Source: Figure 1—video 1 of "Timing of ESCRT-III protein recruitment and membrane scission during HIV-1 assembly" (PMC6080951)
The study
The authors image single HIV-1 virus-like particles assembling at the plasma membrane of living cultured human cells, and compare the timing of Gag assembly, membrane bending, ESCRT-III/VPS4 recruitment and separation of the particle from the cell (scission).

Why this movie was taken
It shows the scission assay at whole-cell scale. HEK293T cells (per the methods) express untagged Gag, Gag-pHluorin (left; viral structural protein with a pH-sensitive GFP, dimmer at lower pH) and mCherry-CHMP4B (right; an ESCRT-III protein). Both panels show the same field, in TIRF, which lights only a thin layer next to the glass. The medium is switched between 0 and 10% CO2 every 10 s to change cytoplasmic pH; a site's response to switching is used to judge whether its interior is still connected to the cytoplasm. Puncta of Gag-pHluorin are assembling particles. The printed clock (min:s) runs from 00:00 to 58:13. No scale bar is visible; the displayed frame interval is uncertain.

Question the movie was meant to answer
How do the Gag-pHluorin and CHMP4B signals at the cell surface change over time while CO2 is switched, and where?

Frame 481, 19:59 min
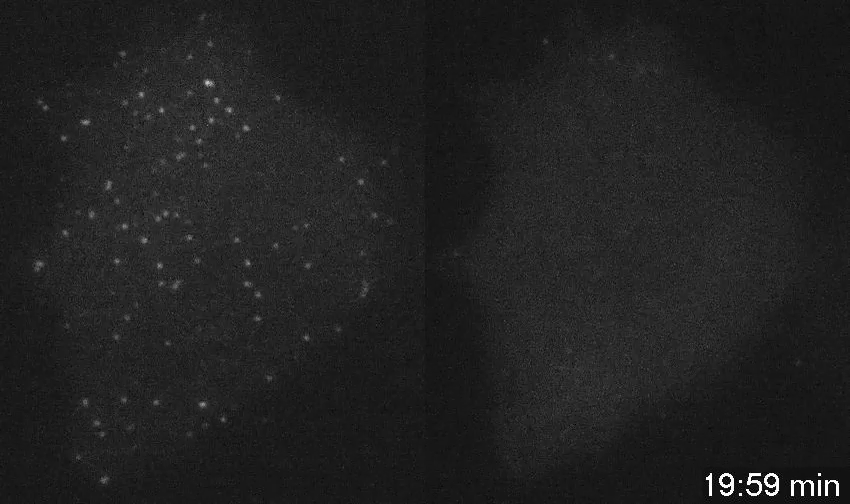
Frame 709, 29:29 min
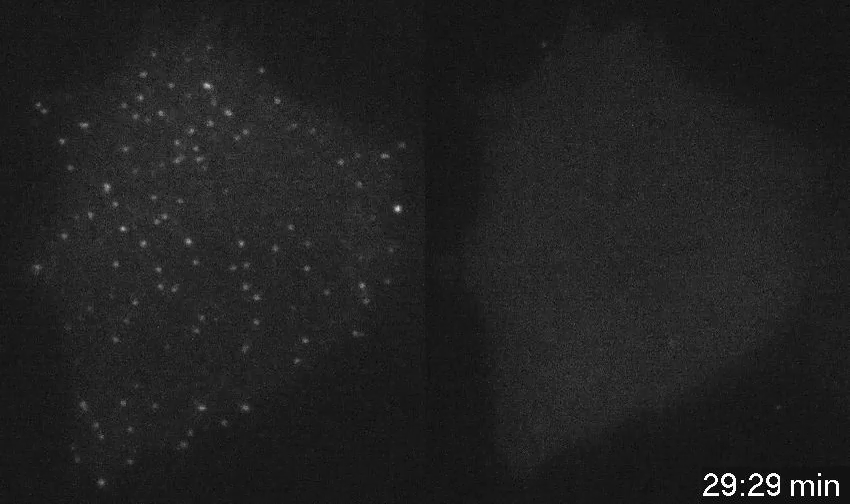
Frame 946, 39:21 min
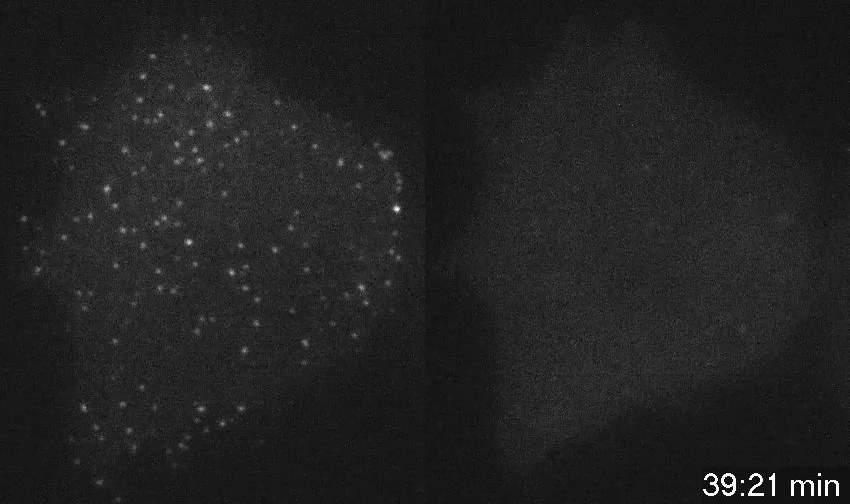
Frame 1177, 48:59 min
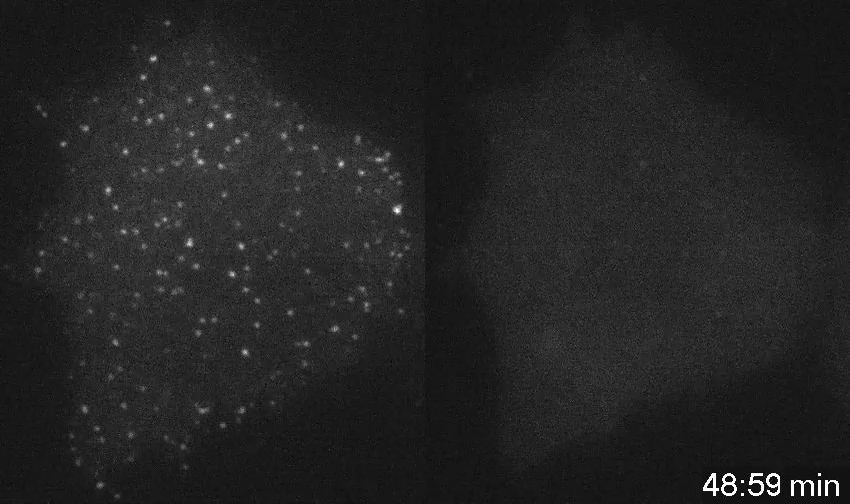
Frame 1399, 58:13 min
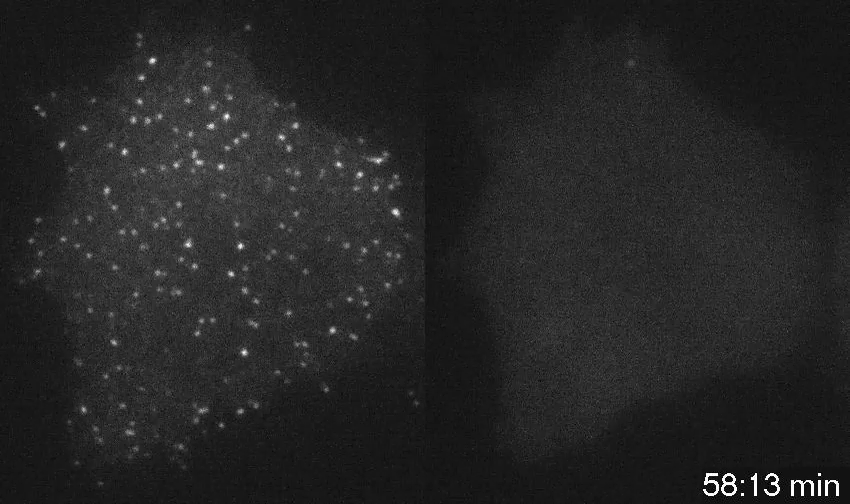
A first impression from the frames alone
A closed Gag site regains its pH response about 27 minutes later. The notes record this site losing its response to the CO2 cycle near 21:00, staying dim, then brightening from about 48:00 as it follows the cycle again. Neck closure should be irreversible, so either a second bud nucleated within a diffraction-limited distance of the trapped first particle, or a neck reopened or fused back. It was the only apparent reversal among the tracked sites. Inference: a second bud beside the first is most likely. This would be repeated use of one membrane spot, which other work cited in the notes rarely saw.

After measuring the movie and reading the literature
New HIV buds form beside sealed-off particles
In one filmed cell, a virus-like particle that had pinched off seemed to reconnect about 27 minutes later, but a second particle growing beside it explains the light better, and new buds appeared next to 9 of 56 such sealed-off particles when about one was expected by chance.

What is missing comes first. The named site is a single unresolved spot; the light assigned to its closed particle after the return is only 1.9 s.e. above zero; the excess of such events rests on one cell and was not repeated in two other movies; and its cause is untested.

The signal reversal is real. A Gag spot (x 213, y 106) assembled by about frame 450 and followed the CO2 cycle with amplitude 12.0±1.6. One CHMP4B burst came at about 20:20-20:45 (z 6.4, absent around it). The response then fell to zero and stayed there for about 24 minutes. From about frame 1150 the spot brightened and responded again, reaching 10.6±2.1. Clipping and drift do not explain it.

Simple reopening fits poorly. It should restore the response without new Gag. Brightness instead tripled with the response, the added light has the modulation of an open bud (0.27±0.05 against 0.23), the total has 0.18, and the responsive source lies about 2 px from the closed particle. A second bud beside the first is the best reading, as the first reader inferred, at about 82%. Reopening with added Gag remains possible.

The claim that it was the only reversal is wrong: ten tracks in this movie do it. In all ten the added light looks open-like, loosely in four. The offset exceeds the control spread in seven. The old closed light clearly persists in six; in four, including the named site, it does not, and in track 10 it fell from 22.6 to 7.9±4.8. One pair in Figure 1-video 3 separates by eye: the closed particle stays unresponsive while the new bud moves off, responsive.

Crowding was tested. Verified new buds lay within 5 px of closed particles 9 times over 56 closed periods, against 1.26 expected (P = 7e-6). Without two doubtful cases it is 7 (P about 3e-4). Across 24 threshold settings the excess is always 3-fold or more, but P exceeds 0.05 in three. Open buds show no enrichment at 5-10 px, against coarse clustering. Vacated spots (3 vs 1.15, P = 0.11) do not decide whether the particle or the membrane spot matters. Video 3 (1 vs 0.83, mostly clipped) and Figure 2-video 1 (2 vs 0.69) show no excess.

The source text read and the five figures viewed do not report reuse; their traces are too short. Ivanchenko 2009 saw several particles from one site once in several hundred events. New here is the pH evidence that the first particle was closed, plus a local-density count in one cell. More unclipped cells and super-resolved pairs would decide.

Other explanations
1. Neck reopened or fused back, perhaps with fresh Gag added (about 10%). Pure reopening predicts no brightness rise, no offset, total modulation 0.23; seen: brightness triples, about 2 px, 0.18. Reopening plus new Gag is not excluded, because the closed light that should remain is only 1.9 s.e..

2. Small mobile bud or neighbour drifting in (about 6%). The rise is gradual over about 12 min and nearby sites stay resolved.

3. Original loss was low signal (about 1%). Brightness was 44 to 25 as response went 12 to 0, after a CHMP4B burst.

4. Clipping, drift or focus (about 1%).

For the excess only:
5. Fine-scale hot spots that need no earlier particle (about 40%). Around 159 still-open buds new buds are not enriched at 5-10 px (relative density 0.69 and 0.30), which speaks against coarse clustering; below 5 px it cannot be tested because buds merge. Around 18 spots vacated by a bud, 3 seen vs 1.15 expected, P = 0.11: undecided.

6. Threshold choice, track mixing or one odd cell (about 25%). Thresholds were set after seeing the data; video 3 showed a track switch.

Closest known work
PMC2766258 (opened, passages), Ivanchenko 2009: live TIRF of single HIV-1 particles; several particles from one site 'very rare', one instance in several hundred events; cites similar results for RSV and MLV. Same: successive particles at one spot. Left as new: the first particle is shown closed by pH, and a local-density count (9 over 56 closed periods, 1.26 expected) in one cell. The denominators differ (all events there, retained closed particles here), so the two rates do not directly conflict.
PMC6080951 (source, opened): same data, not reported in the text read.
PMC6214999 (opened, passages): Gag attraction over 50-100 nm around budding sites in T cells; no reuse after scission in the passages read.
PMC8260224 (opened, passages): Gag prefers IRSp53-curved membrane; a possible mechanism only.
PMC3386619, PMC5495570: not opened, abstracts only. Jouvenet 2008 not found.

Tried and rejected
- Looser pair counts (10 vs 1.57, 16 vs 2.38, 6 vs 1.69) looked like replication in three movies. Requiring brightness to rise with response left the excess only in the main movie; traces of the other hits were moving, clipped or out-of-phase objects.
- Video 3 site (139,163) first looked like true reopening; images showed two objects and a track switch.
- Tracks 60 and 92 rejected as reversals: they arrive already closed, offsets 4-5 px. Without them 7 vs 1.26, P about 3e-4.
- First shift-based null: 9 vs 0.87 within 3.5 px, with different closed periods; replaced by the annulus test.
- Hot-spot controls: open buds testable only from 5 px; vacated spots, without drift correction, 3 vs 1.15, P = 0.11.
- CHMP4B at first closure: clear at 69, weaker at 15 and 54; in track 10 the burst (frames 37-43) does not match its slow loss; none convincing at 3, 19, 50, 53, 115, and three of those tracks have no fully filmed or complete closure.
- No CHMP4B burst after frame 1150 at site 69 (z at most 2.2).

